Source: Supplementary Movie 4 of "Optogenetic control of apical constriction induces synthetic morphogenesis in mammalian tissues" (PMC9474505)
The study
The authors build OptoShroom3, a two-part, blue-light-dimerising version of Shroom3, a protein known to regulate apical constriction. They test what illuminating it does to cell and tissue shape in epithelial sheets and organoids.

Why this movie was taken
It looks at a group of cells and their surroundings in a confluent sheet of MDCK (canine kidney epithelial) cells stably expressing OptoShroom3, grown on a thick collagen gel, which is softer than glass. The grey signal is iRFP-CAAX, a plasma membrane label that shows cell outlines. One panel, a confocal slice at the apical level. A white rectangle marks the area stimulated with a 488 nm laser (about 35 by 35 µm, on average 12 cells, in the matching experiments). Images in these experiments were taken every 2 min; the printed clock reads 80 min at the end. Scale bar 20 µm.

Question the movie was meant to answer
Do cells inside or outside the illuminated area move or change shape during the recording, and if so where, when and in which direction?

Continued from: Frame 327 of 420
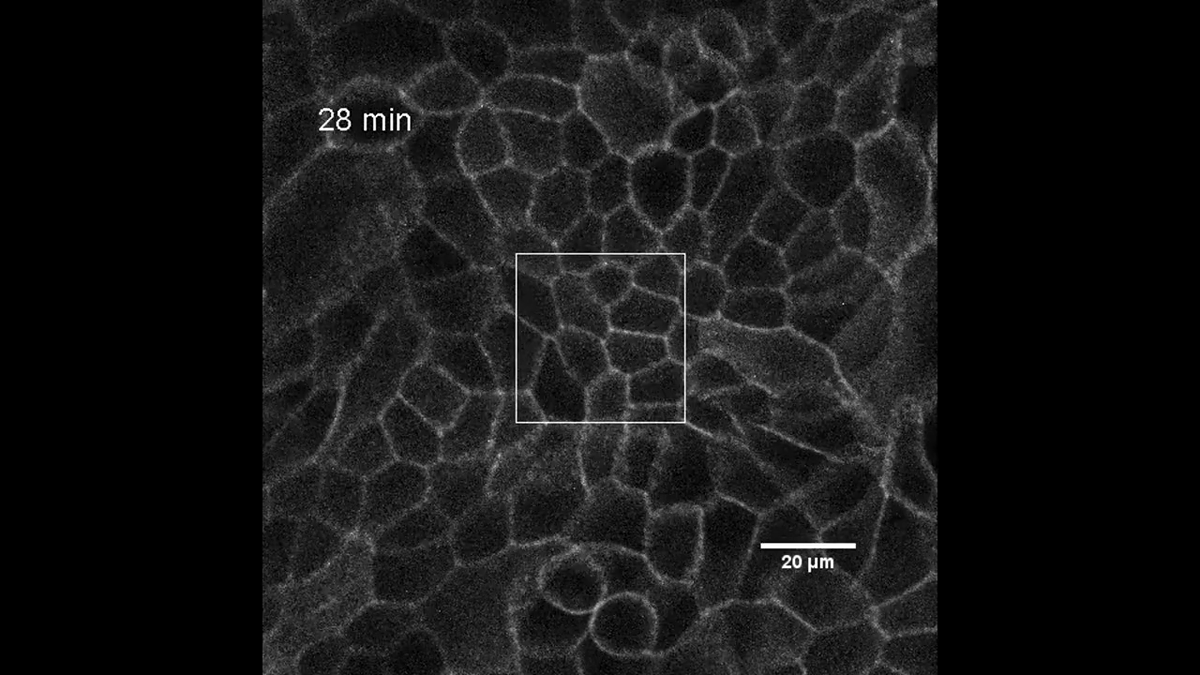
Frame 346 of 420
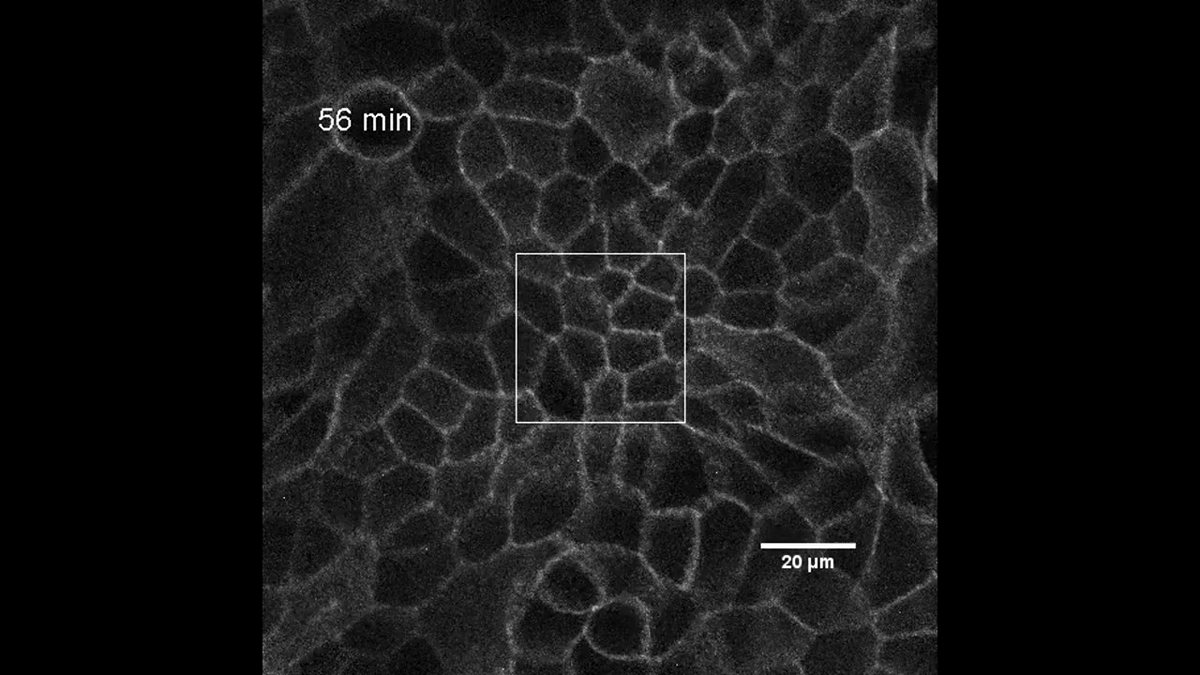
The contracting patch moves from pulling to holding: it gains a little more ground until about 42–44 min, then the lit cells and their neighbours stay nearly in place with the rectangle still on. This replay adds a gradient: the broad neighbour and the cells just beyond it advance by roughly the same 1–1.5 µm, and the movement falls below 1 µm only several cells away. The nearest neighbours therefore seem to be carried almost as a unit, with collagen anchorage taking up the load over several cell widths.

Above the patch, the dividing cell is already pinched at 36 min. Its flanking neighbours are drawn into the furrow and meet, or nearly meet, between the daughters by about 40 min, and still do at 56 min. In other epithelia, the cytokinetic ring pulls on neighbours through shared junctions, so this movement probably needs no OptoShroom3.

The two lower round cells are already less round by 56 min, while the light is still on. Their reshaping is therefore not a response to its removal and fits daughters respreading, though that division was never seen.

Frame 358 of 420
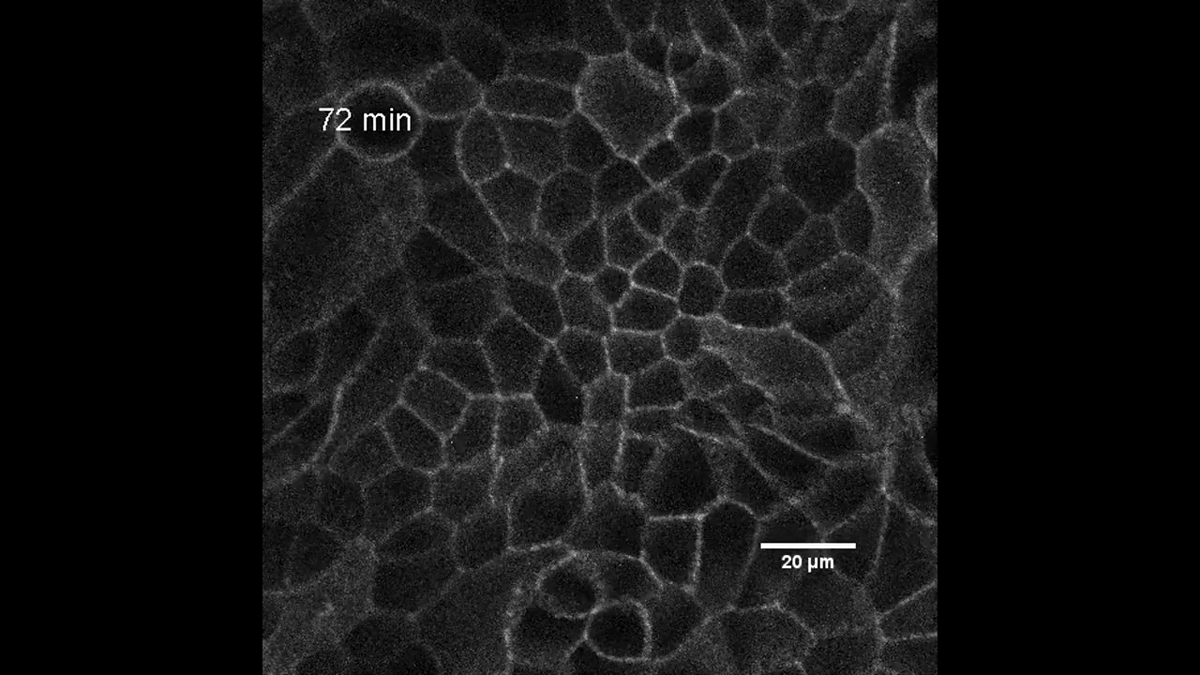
The released patch recoils on all sides, suggesting that stretched neighbours or substrate stored elastic tension throughout the hold. From 56 to 68 min, with the rectangle on, the lit cells and most neighbours barely move; by 70 min the rectangle is gone and the broad neighbour's near end is just beginning to retreat, reaching about 1 µm by 72 min. The small cell beside it regains width and rounds up. The opposite flank and the junctions above and below also move outward by about 1 µm, and the lit apices enlarge together by a few per cent of their resting area.

A sheet that had flowed completely would not spring back, so nearly an hour of pulling left some load in neighbouring cortices, junctions or collagen. Myosin activity in the unlit neighbours could add to the pull. Most of the narrowing is still there at 72 min, probably because residual myosin or remodelled cortex keeps the lit cells tight. Borders just below the patch sharpen while distant outlines change little, which fits levelling apices better than a general change of focus.

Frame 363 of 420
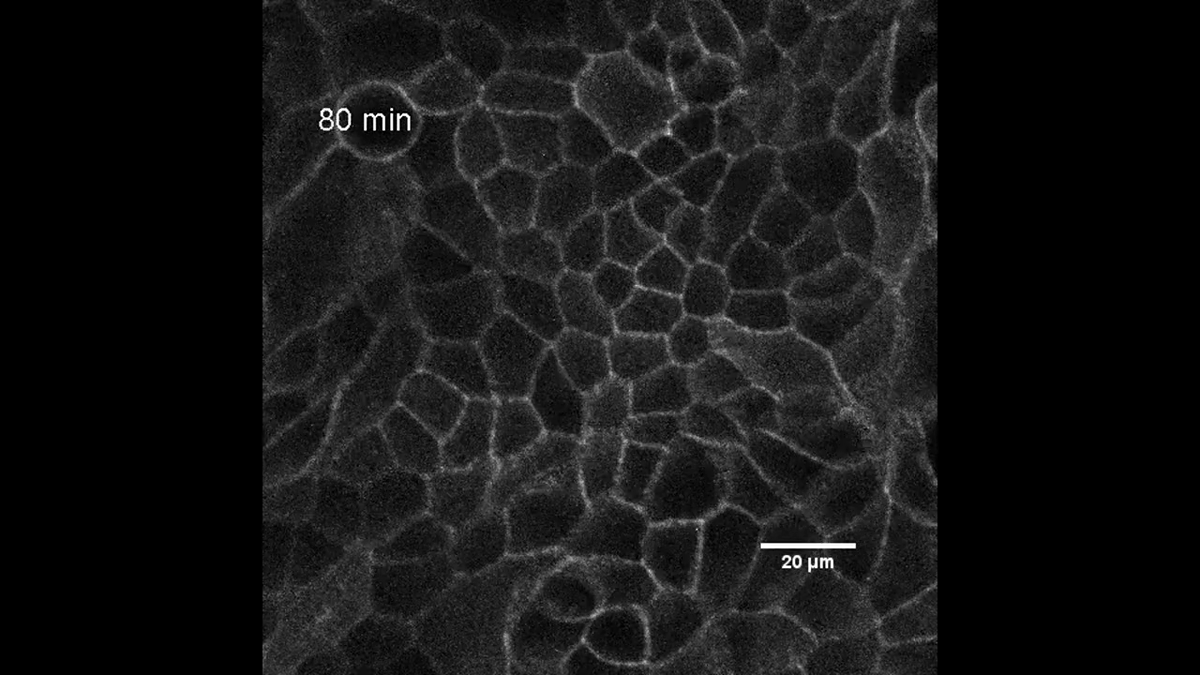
The released patch is still spreading, at a pace that now slackens, as if an elastic recoil is giving way to viscous creep. This replay adds timing. The broad neighbour's near end had retreated only about 1 µm by 72 min; it now gives up about 2 µm more in 8 min, well over half of that by 76 min.

The lit cells lengthen together as it leaves. The row beside the broad neighbour regains roughly 5%, shared among several apices that each widen slightly, so recovery, like contraction, adds up across cells in series. Junctions above and below also move outward by 1–2 µm, which drift cannot produce.

Probably the OptoShroom3 halves have largely separated by now, so residual myosin activity, cortical remodelling and collagen drag set the pace. Membranes just below the patch sharpen steadily, consistent with tilted apices levelling, though focus may contribute. With movement still under way at 80 min, the incomplete recovery need not be permanent.

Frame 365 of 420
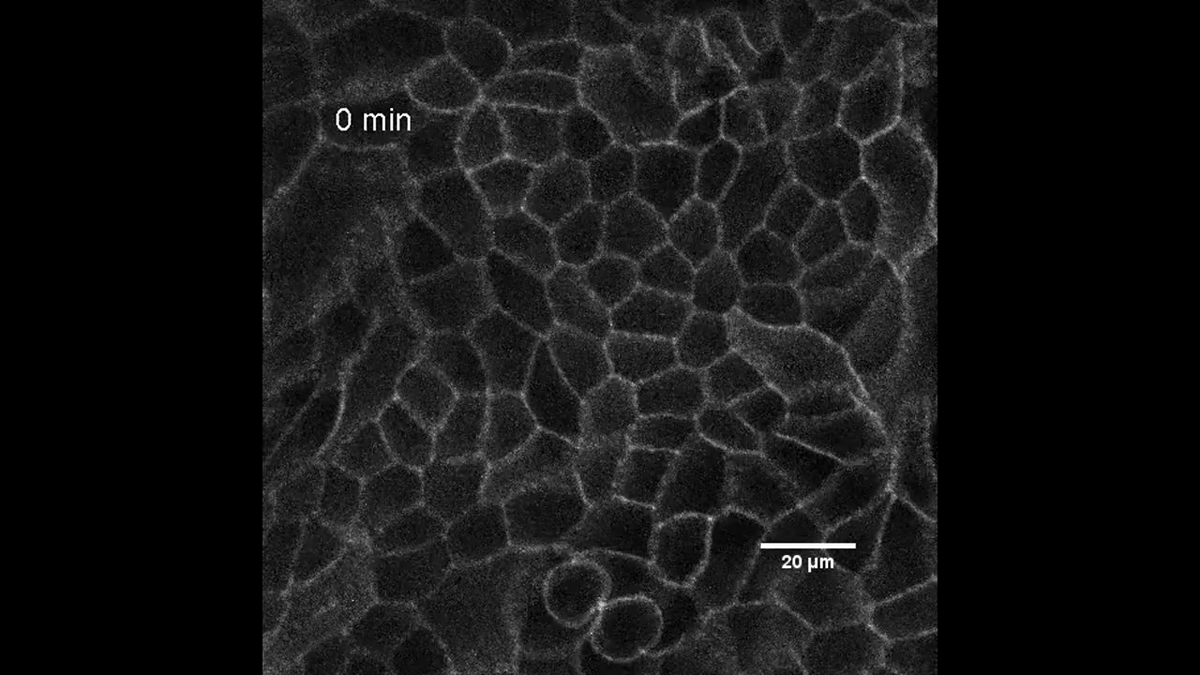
The clock has reset to 0 min, so the recording is replaying and this jump is not a recoil. Set against 80 min, the unlit resting state shows where deformation persists. The central apices remain roughly 15% narrower along the axis toward the broad neighbour but have nearly their starting height, so what is left is directional rather than a uniform apical constriction. Their far edges have almost returned, while displacement adds up cell by cell to about 4 µm at the broad neighbour's near end. That side probably yielded more, or is slower to relax because of residual myosin, remodelled cortex or collagen.

Mitosis has changed the tissue differently. The cell above the patch is replaced by two daughters whose flanking neighbours meet, or nearly meet, between them, whereas the central lit cells keep their neighbours. Light-driven tension therefore mainly reshapes cells here, while division also alters contacts. A separate, distant cell is fully rounded at 80 min, probably in mitosis.

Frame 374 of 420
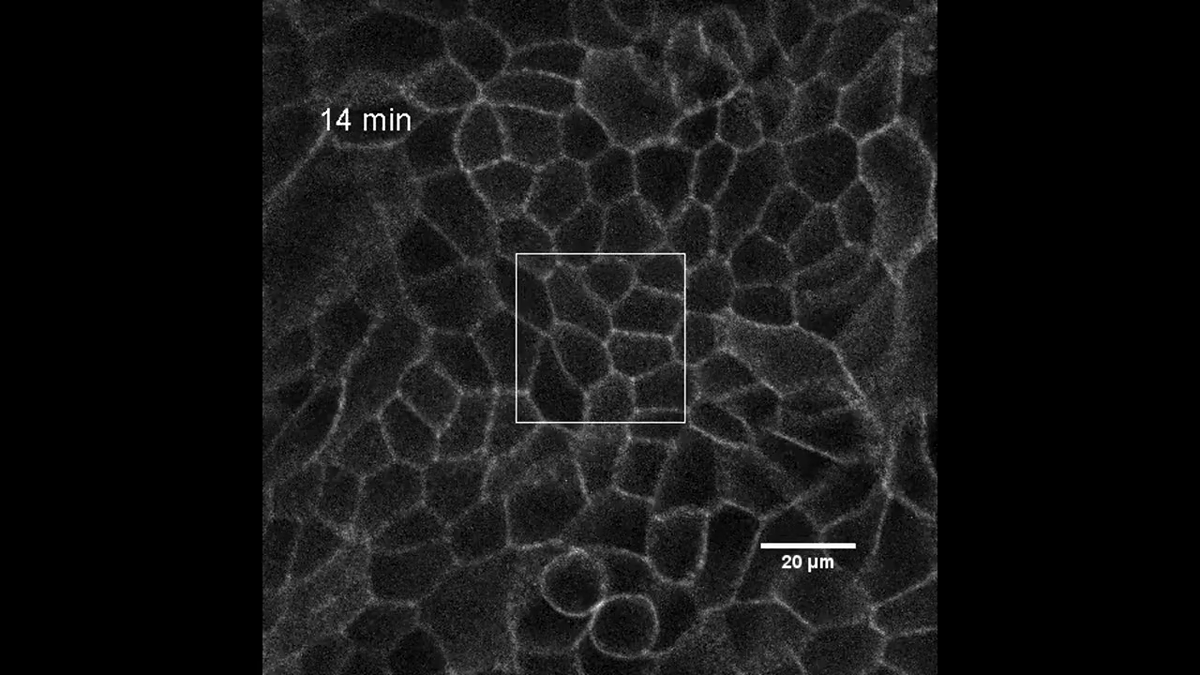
The replay returns to the start of contraction, and it raises a question about where OptoShroom3 acts. Junctions hardly move through the first 8 min without light. The rectangle is present by 10 min, and by 14 min the broad neighbour's near end has advanced roughly 2 µm, while borders just below edge up by about 1 µm or more.

The small cell beside the broad neighbour is narrowing, yet most of its apex lies outside the rectangle, and several other cells along the edge that are mostly unlit are also starting to shrink by roughly 5–10%. Purely passive cells there should be stretched by the contracting patch. Perhaps their lit edges, or scattered light, pair enough OptoShroom3 to activate their own myosin. Alternatively, their apices may tilt or dip under the pull, as some blurred borders suggest, so that this slice overstates the constriction. The lit apices have lost about a tenth of their area, as expected so soon after light onset.

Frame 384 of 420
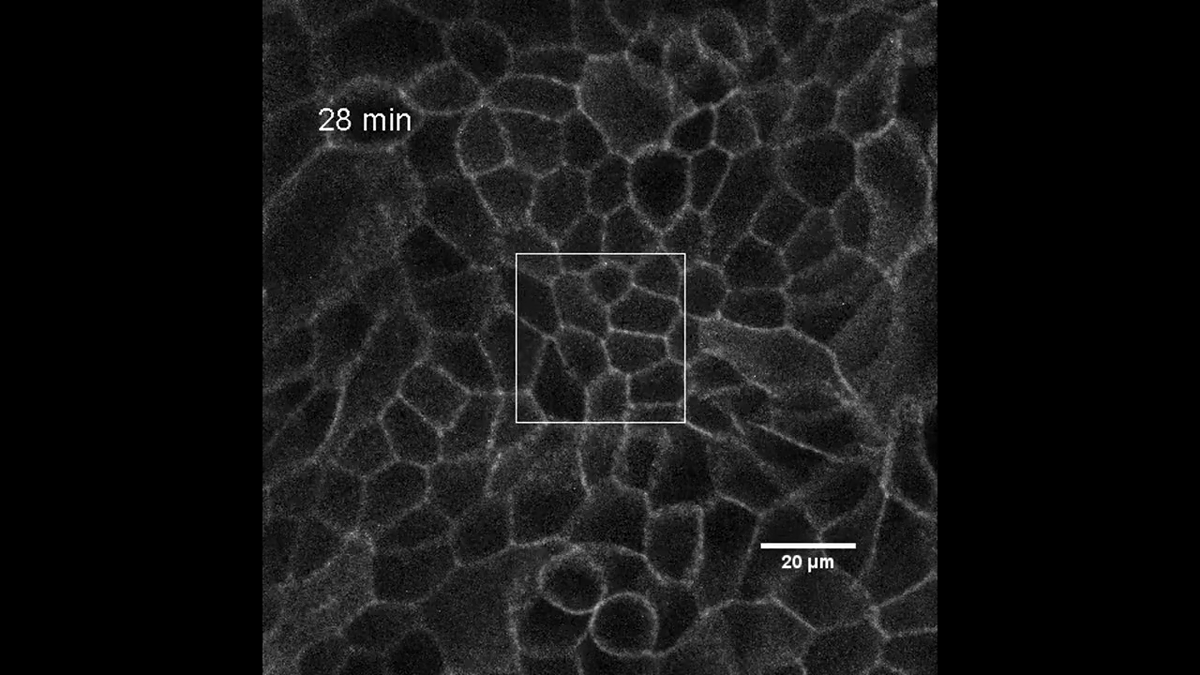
The lit patch shortens in both directions, only a little more along the axis toward the broad neighbour, so contraction at this stage is not strongly directional. This is the 14–28 min stretch again. The lit apices lose roughly 5–10% of their width toward the broad neighbour and about as much height, and the small upper apex shrinks most. The broad neighbour's near end advances about 3 µm, just over half of it by 20 min. Probably OptoShroom3 raises tension all around each apex, while the neighbours and collagen on different sides resist unequally, so displacement is greatest on the broad neighbour's side.

The inflow also changes which cells are lit. The rectangle stays fixed, so the small cell beside the broad neighbour, mostly outside it at 14 min, has nearly half its narrowed apex inside by 28 min. Increasing direct exposure could add active contraction to its deformation, though tilting remains possible. The cell rounding above still perturbs local junctions independently.

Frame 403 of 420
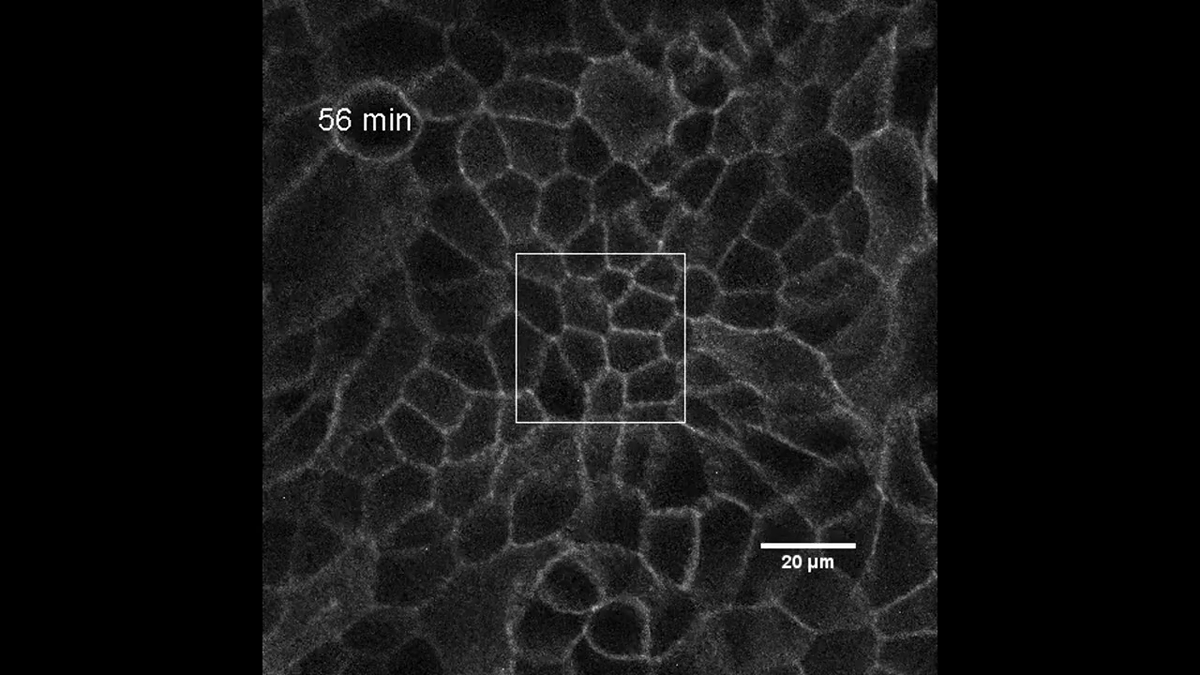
The contracting patch draws the small cell beside the broad neighbour farther into the light, yet this does not set off runaway contraction. This is again the 28–56 min stretch. The broad neighbour's near end advances a little over 1 µm, nearly all by the mid-40s. The small cell, about half lit at 28 min, lies roughly 60% inside the rectangle by 56 min, but its apex is hardly smaller than before, so extra exposure adds little measurable constriction. That it and the inflow both level off suggests that stretched neighbours and anchored collagen resist increasingly, or that its contraction was already near its limit.

A junction farther along the broad neighbour's upper border creeps inward by about 1–1.5 µm, spread through the interval and slowing after the mid-40s, so the outer sheet follows the patch without a clear delay.

Above, cytokinesis runs quickly, from a still-rounded cell at 32 min to a pinched one at 36 min, and adds local movement independent of the light.

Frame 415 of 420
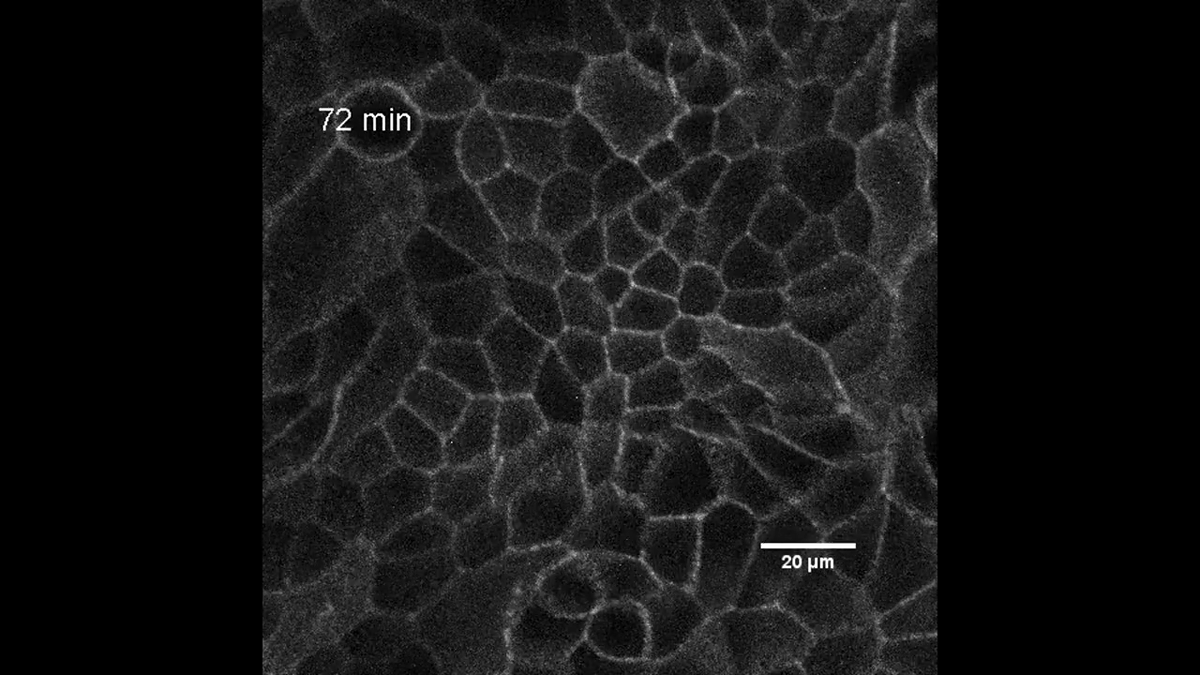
When the light goes off, the early recoil on the broad neighbour's side is shared between the small margin cell and the lit cells behind it. From 56 to 68 min, with the rectangle still on, lit cells and most neighbours barely move. By 70 min the rectangle is gone, and by 72 min the broad neighbour's near end has retreated about 1 µm, most of it after 70 min. The small cell beside it widens by roughly half that amount and rounds up, while its patch-side edge also shifts outward and the lit apices, central ones included, regain a few per cent of their area.

The recoil therefore need not come only from stretched neighbours: once OptoShroom3-driven myosin tension falls, each narrowed cell can re-expand while its neighbours still pull. The small cell's borders also sharpen, so levelling of a tilted apex or a focus shift could exaggerate its widening.

Above the patch, the two daughters persist, their flanking neighbours still meeting or nearly meeting between them, so that contact change does not reverse with the light.

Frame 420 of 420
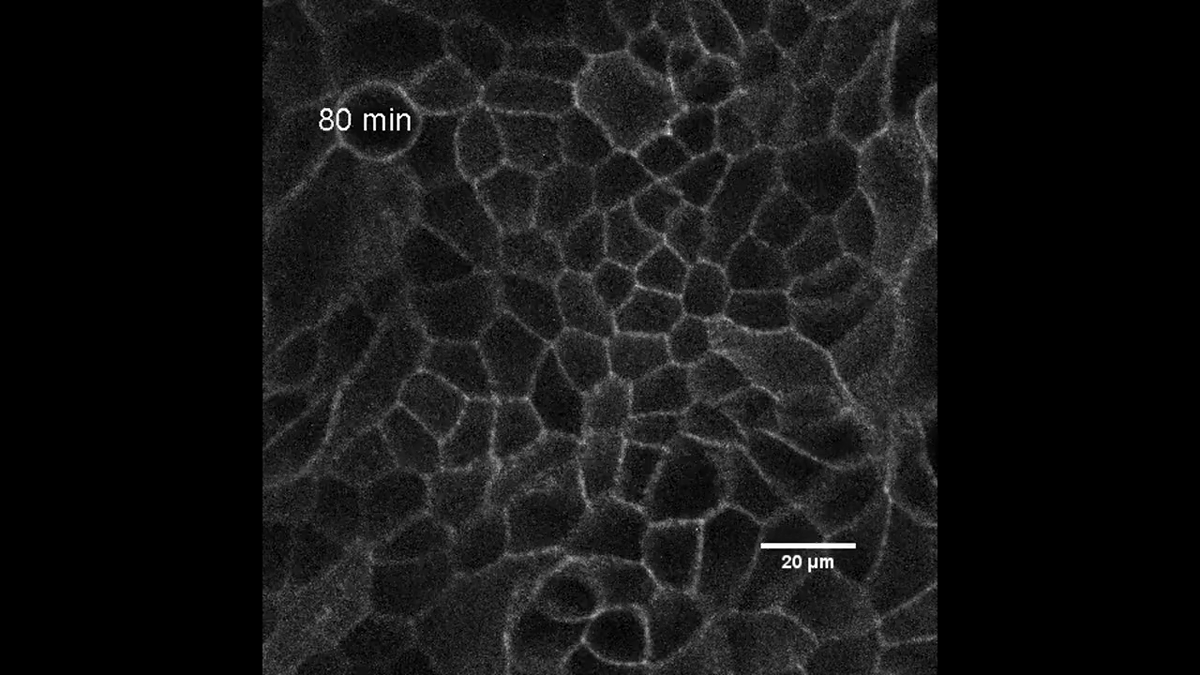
In the later recovery, the lit cells and the cells along the patch edge reopen together, each giving up part of its narrowing. From 72 to 80 min, the small margin cell widens only slightly and is carried about 1 µm outward, while the lit apices beside it gain around a tenth in area, and the central ones just above somewhat less. The opposite flank slips up to about 1 µm the other way, so drift is not the cause.

By 80 min, lit and edge cells have both recovered about half of the area they lost. Similar recovery in the two groups argues for a common pace, set perhaps by decaying myosin activity, a remodelled cortex or slow collagen, none of which is imaged. The return is more complete along the axis between the upper and lower sides of the patch than toward the broad neighbour. Below the patch, a border again separates two cells in the former elongated outline, consistent with levelling apices or focus.

Overall, local light reshapes cells inside and draws neighbours in from outside; about 10 min without light reverses this only partly.

